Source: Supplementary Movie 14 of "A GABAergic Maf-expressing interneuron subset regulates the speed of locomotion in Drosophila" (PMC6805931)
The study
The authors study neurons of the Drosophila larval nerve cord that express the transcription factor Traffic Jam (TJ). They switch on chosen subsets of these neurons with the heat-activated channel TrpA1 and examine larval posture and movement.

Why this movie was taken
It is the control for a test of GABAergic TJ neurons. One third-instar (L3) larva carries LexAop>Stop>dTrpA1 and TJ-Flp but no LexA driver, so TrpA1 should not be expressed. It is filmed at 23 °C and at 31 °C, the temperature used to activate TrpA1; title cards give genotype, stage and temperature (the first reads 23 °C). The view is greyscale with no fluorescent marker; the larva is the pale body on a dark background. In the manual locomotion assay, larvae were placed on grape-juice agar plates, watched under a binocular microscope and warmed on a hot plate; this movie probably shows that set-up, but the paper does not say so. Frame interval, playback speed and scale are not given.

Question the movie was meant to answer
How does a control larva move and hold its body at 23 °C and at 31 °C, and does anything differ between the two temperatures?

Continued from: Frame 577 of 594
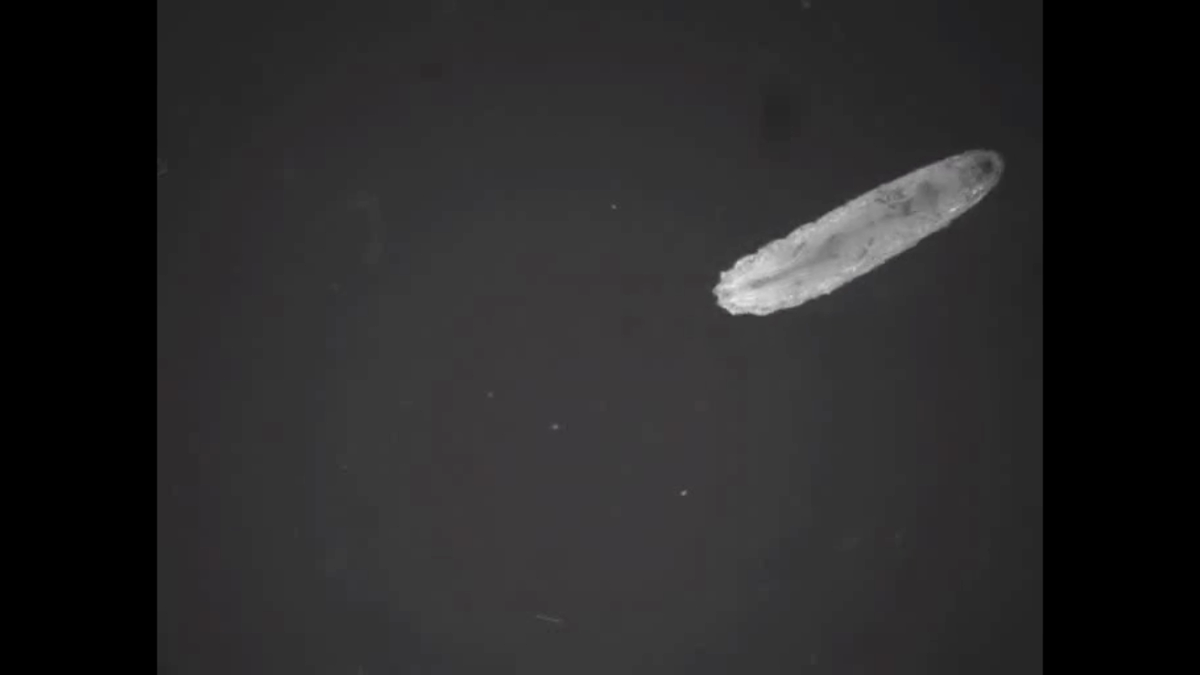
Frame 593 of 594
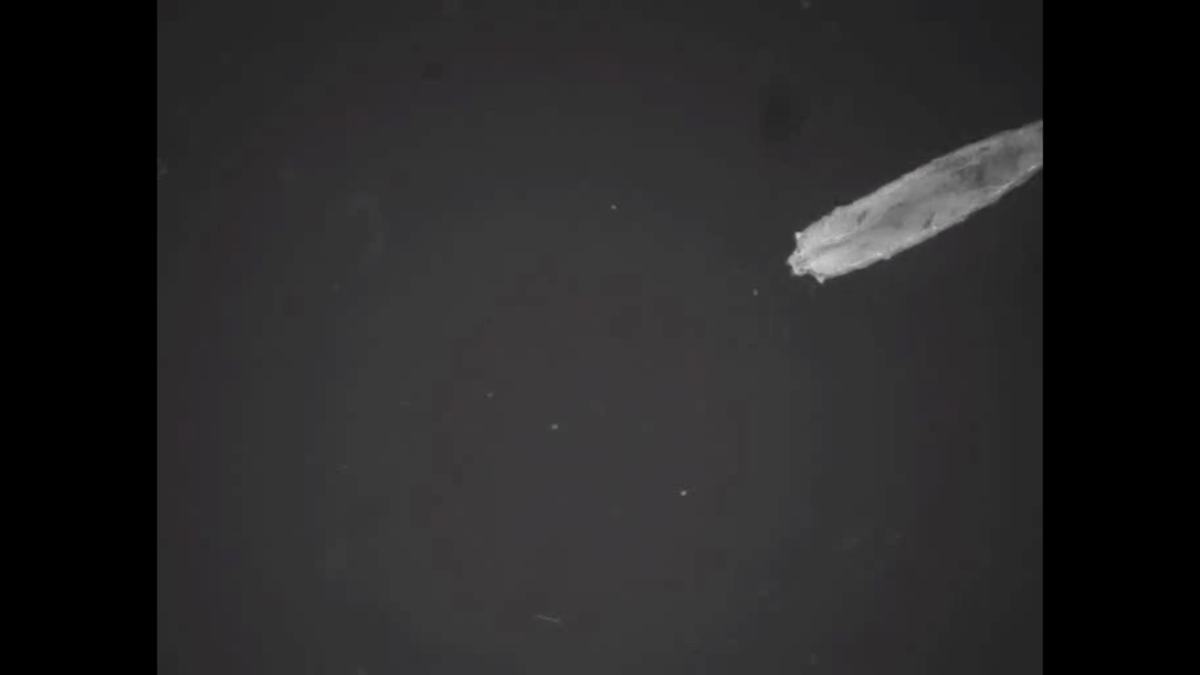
The control larva makes one more full crawling cycle at 31 °C and launches the next, so its motor rhythm stays fast and ordered to the end of the recording. The tail gains about a quarter of a body length along nearly the same heading, and blunt-headed stages recur about 11–12 movie frames apart, within the usual 31 °C range.

The head first shoots out and narrows, then holds while the rear flanks smooth and the tail spreads. The tail next advances with the now blunt head almost still, shortening the body, before the front extends out of view. Body-wall motion is still in the front segments when the tail starts, so each new rear contraction probably begins before they have relaxed.

Across the movie, heat shortened the stride interval from about 21 to 13 movie frames, a stride rate about 1.65 times higher if both parts were recorded at the same speed, while posture, stride order and steering survived. Native temperature effects can probably explain that. The result argues against strong leaky TrpA1 activation of TJ neurons, though one larva cannot exclude subtle effects.

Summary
In a crawling larva, the nerve cord drives body-wall muscles in sequence around a fluid-filled body. Premotor inhibition, as known from other work, helps time the segments. At 23 °C (frames 73–347) the control larva held an extended posture and strode forward about every 21 movie frames. In each stride the tail and the body interior advanced in a short burst, usually slightly ahead of the head, which was then thrust out, drew back and re-extended. Motion of the body wall then travelled from tail to head and reached the front as the next tail advance began, although single segments were not counted. Front bends of about 15–20° (frames 150–225) were gone by frame 230.

At 31 °C (frames 431–593) the same sequence recurred about every 13 movie frames. Each stride still gained roughly a sixth of a body length. Head redirections at frames 484, 513 and 527 were of similar size to those at 23 °C and were followed by renewed straightening. Probably, warmth sped up an intact circuit in which TJ neurons were not being forced to fire.

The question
The control larva crawls forward with an extended, balanced body at both temperatures, with no sustained curling, paralysis or loss of rhythm. Frames 73–347 show the baseline and frames 431–593 the heated behaviour. The main difference is rate: strides are about 1.65 times as frequent at 31 °C, with the same order and nearly the same length (about 0.16 against 0.175 of a body length). In other work, D. melanogaster larvae also crawl faster at 32 °C (PMC8411537). A second control larva of the same study (Supplementary Movie 19) also strides faster in its 31 °C part, about every 11 frames against about 16.

The movie answers clearly for this animal's gross posture and coordination, but only partly for speed and turning. Both parts repeat frames in the same pattern, so they were converted alike, but recording speed is not given and timing is good only to about two frames. The nine still frames before the second card are a held picture, not a pause. Turns are few, and the head leaves view at the end of both parts. Normal crawling argues against strong leaky TrpA1 activation but does not measure TrpA1 expression.

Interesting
First, heat shortened the wave itself. It crossed the body in about 19–21 frames at 23 °C and 11–13 at 31 °C, filling nearly the whole cycle at both temperatures. In other work, larvae speed up first by shortening the gap between waves and, once that gap is minimal, the wave as well (PMC10409504). This larva may already have been near that limit. I am moderately confident; timed recordings of many larvae over a temperature series, with and without native thermosensory function, would separate general warming from sensory drive.

Second, the tail usually started about two frames before the head at both temperatures, shortening the body by up to about a tenth, and body-wall motion was still in the front segments at that moment. The next wave may therefore begin before the front segments relax. The lead itself is fairly certain, its cause is not; segment-resolved muscle calcium imaging in crawling larvae would test it.

Third, most abrupt changes of front bend came as the head was launched with the tail advance (for example frames 188, 228, 513 and 527), in both cold and heat. Exceptions came just after a launch (frame 150) and before the tail moved (frame 484). Other work finds bending suppressed through most of the stride and released briefly early in the cycle (PMC13480992). Steering may be gated in the same way here. Confidence is moderate to low, because the head also changes shape at launch; head angle could be plotted against stride phase in many larvae, with left–right muscle imaging.

